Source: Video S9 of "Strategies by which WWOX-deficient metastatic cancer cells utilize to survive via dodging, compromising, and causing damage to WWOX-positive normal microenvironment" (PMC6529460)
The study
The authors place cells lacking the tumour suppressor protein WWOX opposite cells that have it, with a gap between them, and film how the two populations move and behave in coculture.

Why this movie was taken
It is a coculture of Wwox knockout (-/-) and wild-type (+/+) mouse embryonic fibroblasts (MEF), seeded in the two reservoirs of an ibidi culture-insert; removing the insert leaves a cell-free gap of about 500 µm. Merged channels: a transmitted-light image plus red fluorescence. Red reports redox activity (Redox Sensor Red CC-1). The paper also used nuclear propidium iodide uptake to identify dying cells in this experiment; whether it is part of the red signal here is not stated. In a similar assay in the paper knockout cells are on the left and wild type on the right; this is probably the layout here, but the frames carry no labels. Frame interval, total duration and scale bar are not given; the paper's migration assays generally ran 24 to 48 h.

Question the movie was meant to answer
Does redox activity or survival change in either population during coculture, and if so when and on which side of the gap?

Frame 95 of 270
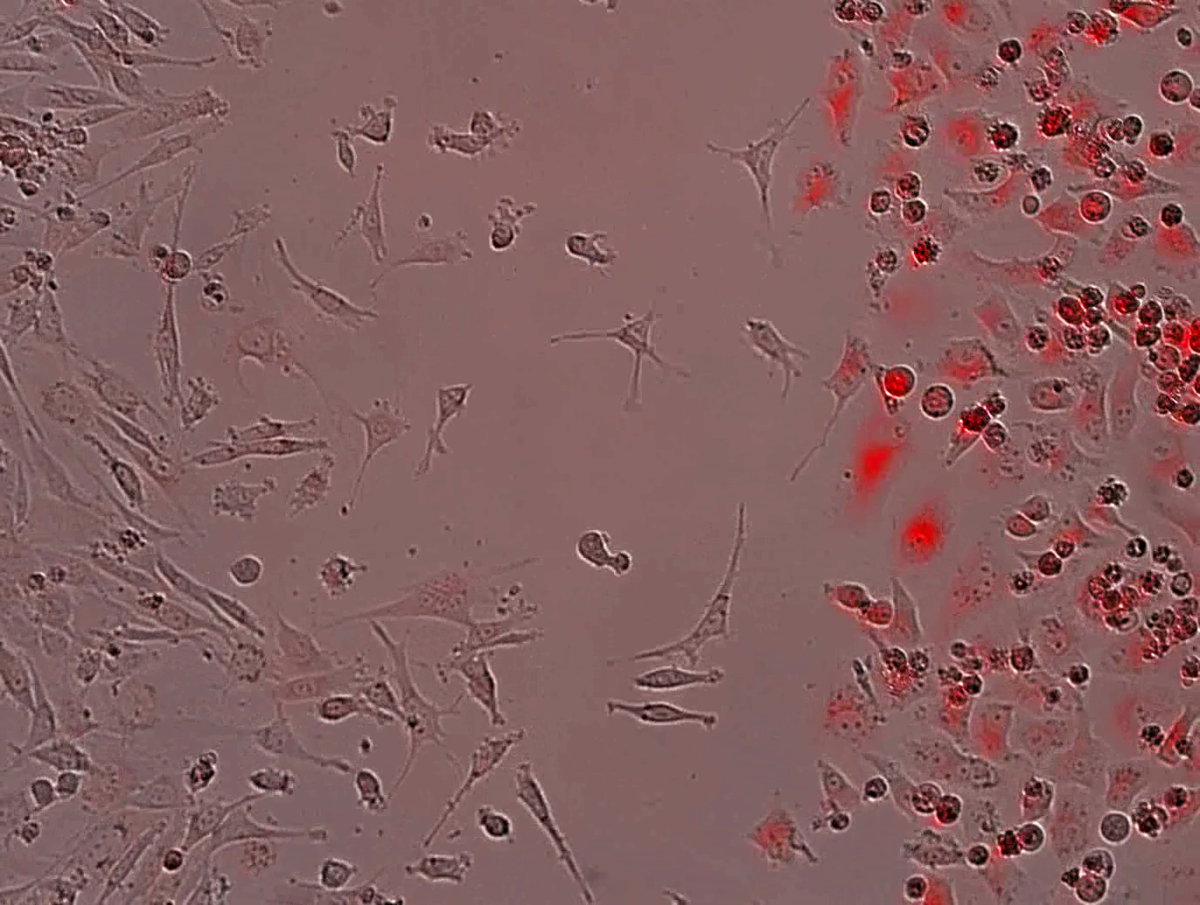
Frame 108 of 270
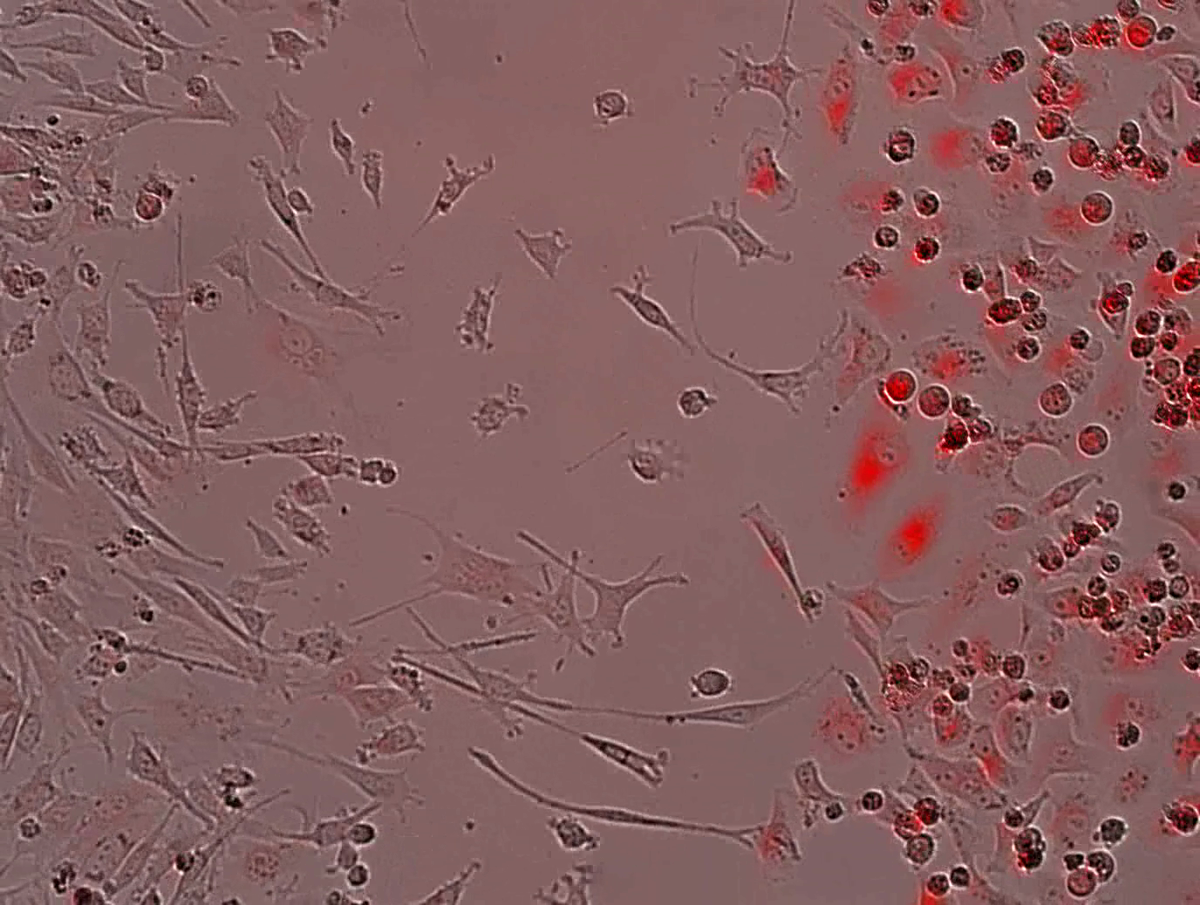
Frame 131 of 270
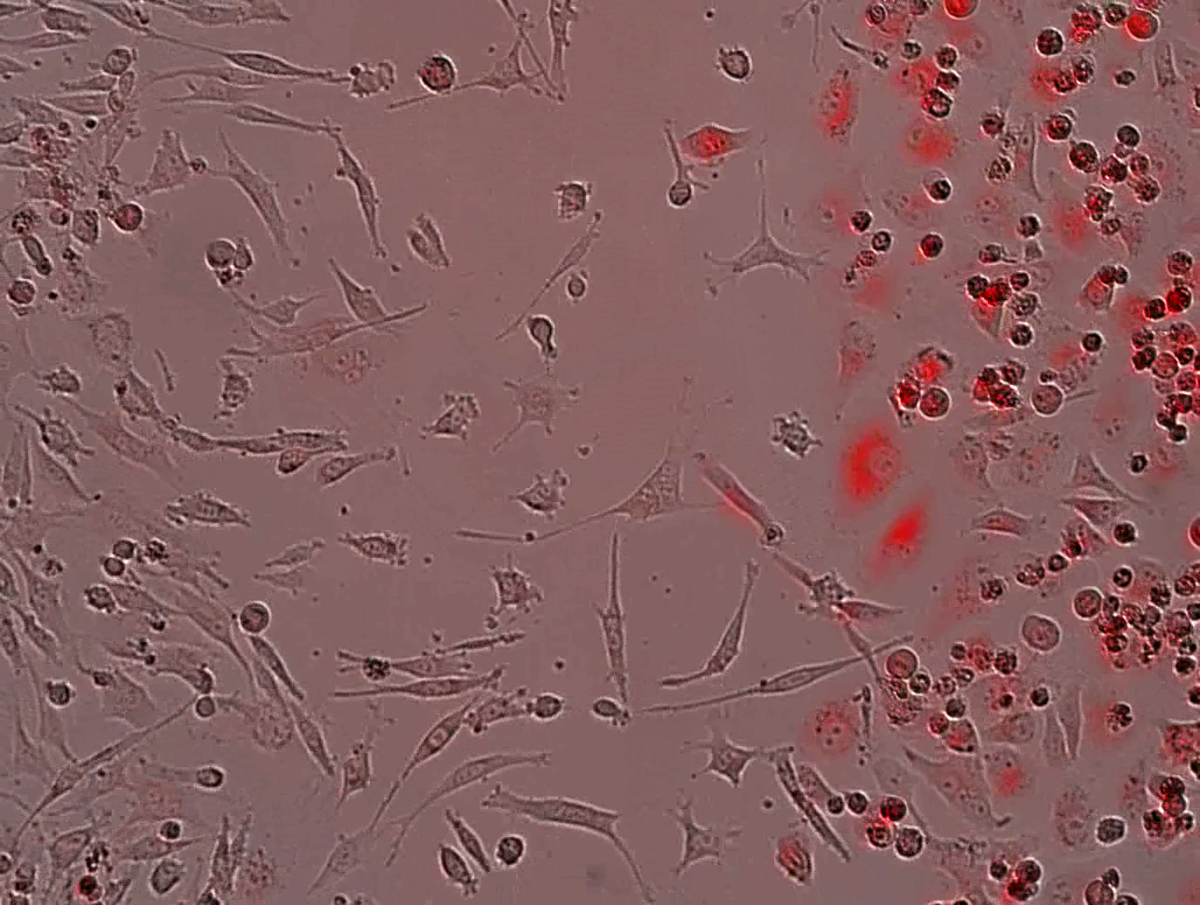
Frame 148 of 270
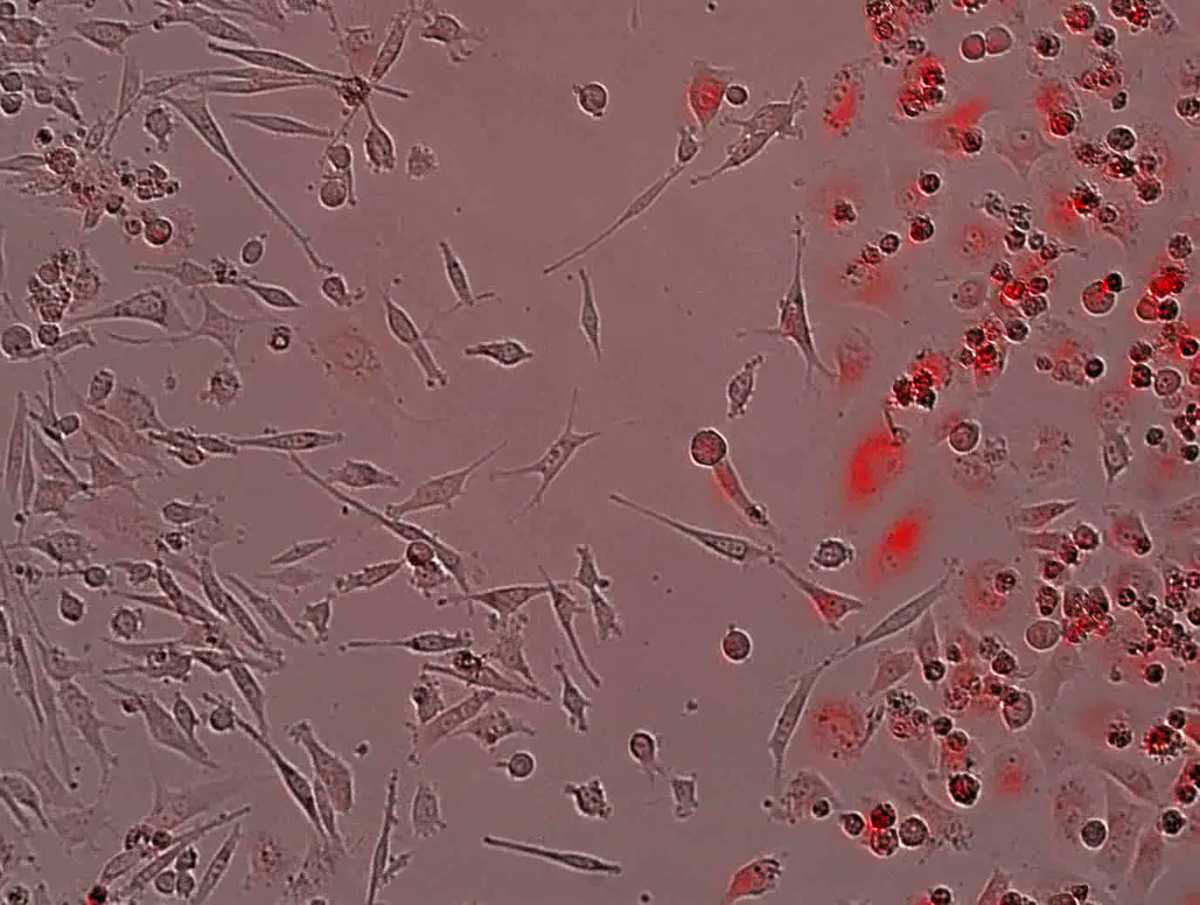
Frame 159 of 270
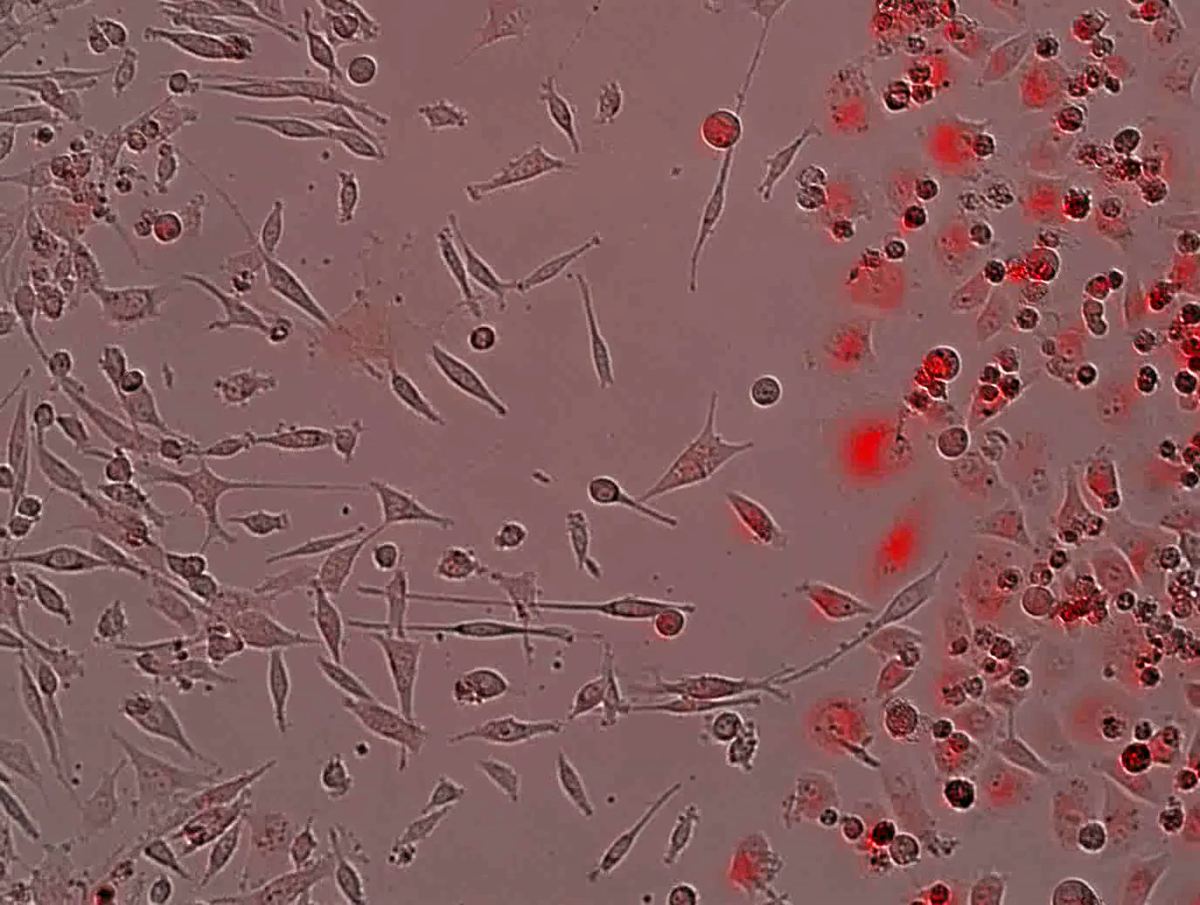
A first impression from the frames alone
Redox level may track how well a cell divides rather than whether it dies. Seen in the noted cases: weakly labelled round cells often split into two similar cells that flatten (about 123 to 131, 199, 225 to 245, 264). Strongly labelled ones more often divide late, into about three bodies, or break up (about 87, 183, 218, 225, 245). Labelled cells that divided equally (95 to 108, and the gap migrant by 205) are exceptions. Inference: signal may be coupled to mitotic fidelity even though it predicts death poorly. Cell size or ploidy could drive both, because larger cells hold more dye.

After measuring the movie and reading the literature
Redder dividing cells fail more, partly through size
In 44 clearly scored rounding cells, those with more red label more often split into three or more bodies or died while round; cell size explains much of the multi-body divisions, and whether label matters beyond size is unresolved.

What could not be tested comes first. There is no DNA marker, no volume-corrected redox measure, no redox perturbation and no second scorer. Ploidy and cause are therefore inference, and no experiment here separates redox state from dye content.

The observation holds. On the wild-type side of the coculture, 44 rounding cells could be scored with confidence: 26 split in two, 9 formed three or more bodies and 9 died while round. Failures rose from 4 of 15 and 3 of 14 in the two lower red tertiles to 11 of 15 in the highest. It is a tendency: bright cells divided equally near frames 92 and 142, and dim ones failed at 119 and 179. Red before rounding was not significantly higher (p=0.11), so the order of events is open.

The reader offered two readings, redox or size. For multi-body division, size is the stronger predictor: it holds among cells of similar red in both movies (p=0.005 and 0.012). All 8 of 8 confident cells with radius of at least 19 px failed in the coculture and 6 of 6 in the control; with uncertain cells the counts are 10 of 13 and 11 of 13, and the cut-off was chosen afterwards. For death while round, size does not explain the pattern: only 3 of 9 confident deaths were large.

Does red matter at equal size? In the confident coculture cells there is no sign (p=0.37), but numbers are small. In the control it is borderline (p=0.06). Pooled, it is p=0.09 for confident cells and 0.025 for all, one-sided. Radius was measured to about 1 px, so imperfect size correction could produce this. I therefore cannot decide between size and a partial redox contribution, and my first draft leaned too far towards size.

The wild type versus wild type movie shows that knockout cells are not needed: 11 of 54 confident cells formed several bodies, against 9 of 44 in the coculture, and failures were again redder (AUC 0.80). One red cell there divided into three at frame 92. Only one side of one control field was scorable.

Multipolar division of tetraploid mouse fibroblasts (PMC3208627) and raised ROS in polyploid cancer cells (PMC9829701) are published. New, modestly, is the per-cell association in untreated fibroblasts. The source paper plots whole-side fluorescence and apoptosis and does not discuss it. A caution follows: 26 of 44 confidently scored rounding cells on this side went on to divide in two, so rounding alone is not apoptosis.

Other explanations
1. Redox state contributes to failure beyond size. About 22%. For: pooled residual above; control red given size p=0.06 (confident and all). Against: coculture confident p=0.37, M alone 0.45; no effect below 19 px; bright equal and dim failed divisions exist. Correlation only.

2. Long arrest or early dying raises red. About 13%. For: failures stay round far longer; pre-rounding red is not significant and for D is near chance (AUC 0.60 and 0.54); propidium iodide in the red channel is not excluded. Against: red was read early in the round phase; duration vs red is weak (rho 0.25, p=0.06).

3. Optical thickness, uneven loading or mixed genotype. About 10%. Dim knockout immigrants could inflate late B. At x>=980, large cells failed 4/5 vs 8/32 (p=0.03) and red among smaller cells gave AUC 0.60, p=0.40.

Knockout exposure is not required for multi-body division: confident M was 11/54 in the control and 9/44 in the coculture. Death while round was 2/54 vs 9/44, one field each.

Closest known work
PMC3208627 (opened), nearest: live imaging of tetraploid mouse fibroblasts including primary MEFs, which enter mitosis and divide multipolarly, more often without p53 (38% in p53-/- MEFs). Same: MEF-type cells dividing into several bodies. Differs: ploidy induced and verified, no redox signal.

PMC9829701 (opened): cisplatin-surviving polyploid bladder cancer cells show more mitochondria and ROS. Same: link between large polyploid cells and ROS. Differs: drug-treated cancer cells, no division outcome.

PMC6721694 (opened; abstract): heat-induced polyploid cancer cells divide multipolarly. Differs: no redox readout.

Abstract only: PMC10257419 (tetraploid cells, longer mitosis under CENP-E inhibition); PMC10613160 (Wwox-/- MEF genome instability).

Left as new: a per-cell association of Redox Sensor Red CC-1 signal with division outcome in untreated fibroblasts, in two movies; not found in checks.

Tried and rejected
First draft's claims now withdrawn: that size 'explains the coculture data' (it fits M, not D) and that the control is 'decisive'. Its 'red adds almost nothing' used log red in a logistic fit (-22.69 to -22.51); with within-movie ranks the gain is larger (-25.42 to -23.97), so that result depends on scaling. Adding time turned the red coefficient negative while size stayed positive; frames >=130: large 10/13 vs small 5/29 failed, red among small AUC 0.47. Red divided by radius still gave AUC 0.69, p=0.03 for M+D, but p=0.15 for M. Reader's view that red predicts death poorly: not upheld for death while round (AUC 0.72 confident, 0.66 p=0.089 all); interphase death not scored. Detection over the full frame timed out; 120 smaller round tracks added five events; control right side unusable. Some control cells had been seen in colour before scoring. Several tests were run without multiple-testing correction.

